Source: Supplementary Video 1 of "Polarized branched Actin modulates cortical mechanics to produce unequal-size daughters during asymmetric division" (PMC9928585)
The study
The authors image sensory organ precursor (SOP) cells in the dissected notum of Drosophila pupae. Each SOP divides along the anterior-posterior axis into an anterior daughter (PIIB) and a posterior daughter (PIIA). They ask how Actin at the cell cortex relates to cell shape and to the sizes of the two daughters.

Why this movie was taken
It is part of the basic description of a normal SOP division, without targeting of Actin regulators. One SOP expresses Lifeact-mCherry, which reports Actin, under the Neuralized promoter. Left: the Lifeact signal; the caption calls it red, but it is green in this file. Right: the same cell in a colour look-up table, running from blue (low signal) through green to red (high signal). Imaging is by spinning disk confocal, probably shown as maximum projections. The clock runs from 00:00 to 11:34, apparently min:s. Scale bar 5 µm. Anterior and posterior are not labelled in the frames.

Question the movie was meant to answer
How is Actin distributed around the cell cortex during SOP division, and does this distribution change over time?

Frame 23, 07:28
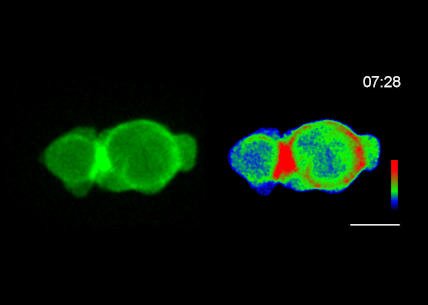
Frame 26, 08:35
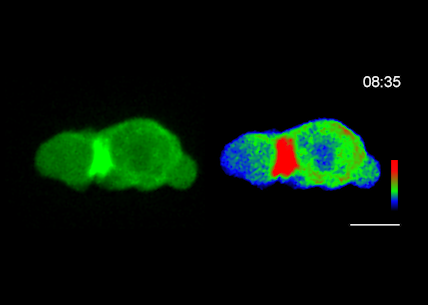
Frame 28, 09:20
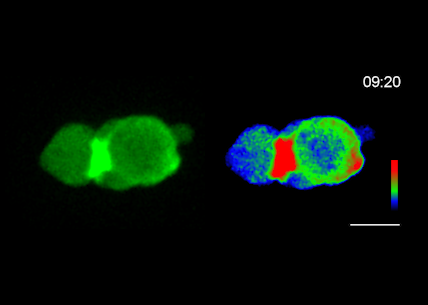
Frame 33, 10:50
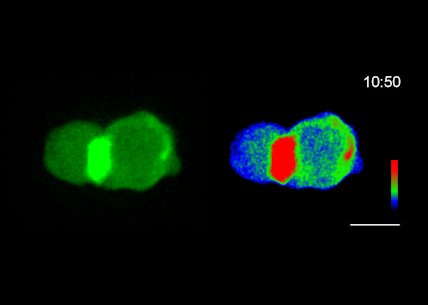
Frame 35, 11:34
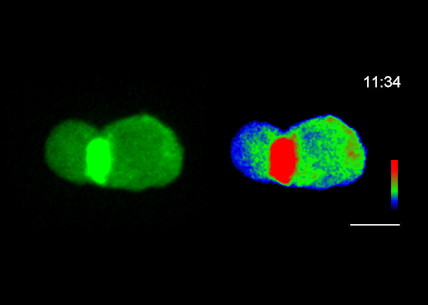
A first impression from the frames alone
Polar blebs seem to switch sides, appearing away from the patch that has just been reinforced. Seen: a bleb emerges at the centre of the pole (07:05-07:50). The next emerges toward one flank at 08:35, while the brightest rim left at 08:13 lies partly toward the other flank. That bleb is drawn into a dense Actin knob by 09:20, when a new dim bleb appears on the opposite shoulder. Once this is lined and absorbed, the dense rim lies on its side (10:05) and a broad dim bulge appears on the first side. The notes treat these as successive weak sites; the order looks more like alternation, with each switch taking about two frames (roughly 45 s). Inference: re-covered cortex contracts, raises pressure and ruptures or detaches the less reinforced shoulder, giving a relaxation oscillator confined to one pole. Pressure-driven polar instability is known from other dividing cells. Weakening evidence: there are only about three switches, and the 10:50 bleb arises on the recently used side, beside the brightest patch.

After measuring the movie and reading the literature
Polar blebs change position, but no proven alternation
In one fly sensory precursor cell, five short-lived bulges pop out one after another at the actin-rich end of the larger daughter, too few and too irregular to show that they truly alternate sides or avoid recently reinforced cortex.

The test that would settle this claim, bleb order in many cells with fast 3D imaging, cannot be run here. The tests that can be run on one cell and five blebs do not support an alternation rule, and are too weak to exclude one.

At the end of a sensory organ precursor division the larger, posterior daughter blebs at its actin-rich pole. The blebs are real. With three repeated frames removed, the unrolled outline shows outward events near +12, -26, +24, -31 and -28 degrees from the division axis, starting at 07:05, 08:35, 09:20, 10:05 and 10:50. The last is small and placed by eye. Fresh blebs are Lifeact-poor in 5 of 5; filling followed by retraction or re-lining is clear in 3 of 5.

The sides read up, down, up, down, down. Three switches of four occur in 31% of coin sequences, 50% of shuffled orders, and 78% of sequences that merely avoid the last site. The first bleb is nearly central; without it, 2 of 3 switches has P = 0.50. A bleb lies clearly opposite the previous Lifeact maximum in 3 of 5 cases, or 2 of 5 with a thinner rim, where the frame-26 case reverses. The distance test gives P = 0.10-0.17 over seven settings. Future sites sit at mean percentile 0.39-0.44 of rim Lifeact, close to chance, although a planted 25% dip would have been found.

One feature remains as a lead: in 3 of 13 steps one shoulder retracts as the other advances (Pearson -0.71). It was found post hoc, the rank correlation is weak, and removing these steps abolishes it. The 45 s spacing equals two frames, so a period cannot be read.

None of four other movies gives a usable bleb series. The source paper already reports frequent, large posterior blebs with myosin bursts and an axial kymograph of them. Its stills of another SOP and of a neuroblast show several blebs at once, unlike strict two-site alternation. The panels I opened do not plot angular order; others were not opened. Woolley and colleagues predicted that bleb retraction can trigger another bleb elsewhere, so only the angular sequence in this cell is left as new.

I conclude, at about 80%, that this is ordinary blebbing of a tense pole with at most weak local avoidance. Blebs, positions and Lifeact are seen; pressure, contractility and refractoriness are inferred and untested.

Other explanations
1. Relaxation oscillator between two shoulders, about 7%. For: three reciprocal swap steps; 54-65 deg between bleb and preceding Lifeact maximum for the first three blebs at the main setting. Against: 3 of 4 switches is not unusual, the last bleb breaks the pattern, the first is near-central, the frame-26 case reverses with a thinner rim, the period equals two frames, no replicate. Needed and not possible here: bleb order in many cells, 2-5 s sampling, 3D.
2. Independent sites under fixed tension. For: coin, shuffle and patch tests do not reject it. Against: only the post hoc reciprocity. Counted within the favoured view.
3. Pressure coupling, retraction of one bleb triggering the next anywhere, about 10% as the main driver of order. For: reciprocal steps; predicted by Woolley 2015. Against: at 25-26 the receding bulge was already mostly absorbed, three steps carry the correlation, and projected area is not constant (8,721 to 9,301 px). Needed: volume and pressure measurement.
4. Projection or sampling artefact hiding other blebs. The five are real, but the order may be incomplete; the bleb at frame 28 is very dim. Cannot be excluded and can act together with any of the above.

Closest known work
PMC4632591 (Woolley 2015; opened) is nearest for mechanism: a model in which bleb retraction raises pressure and may trigger a new bleb somewhere on the cell, 'a continual cascade of expansions and retractions', possibly before the last has fully retracted. It is axisymmetric, one bleb, with no side alternation.
PMC9928585 (source; passages and figures opened) is nearest for the phenomenon: same posterior blebs, rate and myosin bursts; not their angular order.
PMC9337749 (review; opened): the reformed cortex retracts a bleb or seeds a consecutive one; inflation at the front is matched by retraction at the back. Migrating cells.
PMC5532237 (opened): Dictyostelium bleb sites predicted by cell geometry; here curvature gave no consistent prediction (percentiles 0.07-0.56).
PMC10331462 (search entry only): SCAR/Arp2/3 protrusions at the neuroblast apical cortex; different protrusions.
Sedzinski 2011 on polar contractility was searched for and not found; recalled only.
What is left as new: only the angular sequence of five blebs in one SOP, without a demonstrated rule.

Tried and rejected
Lifeact index in the frame after the movement gave rho = -0.81; rejected because a fresh bleb is dim by nature, and Lifeact in the frame at the start of the movement (lag 0) gave only -0.06 and one frame earlier +0.20. (My first draft quoted only the +0.20.) Curvature as predictor: inconsistent. Reciprocity kept only as a lead. The single-angle percentile of 0.33 weakened to 0.39-0.44 when the site was averaged. Video 5 late protrusion values: segmentation failure, discarded. Display gain is uncalibrated; saturated pixels in the green panel rise from 13 to 761 as the cytokinetic plate brightens, and rim saturation was not counted separately.

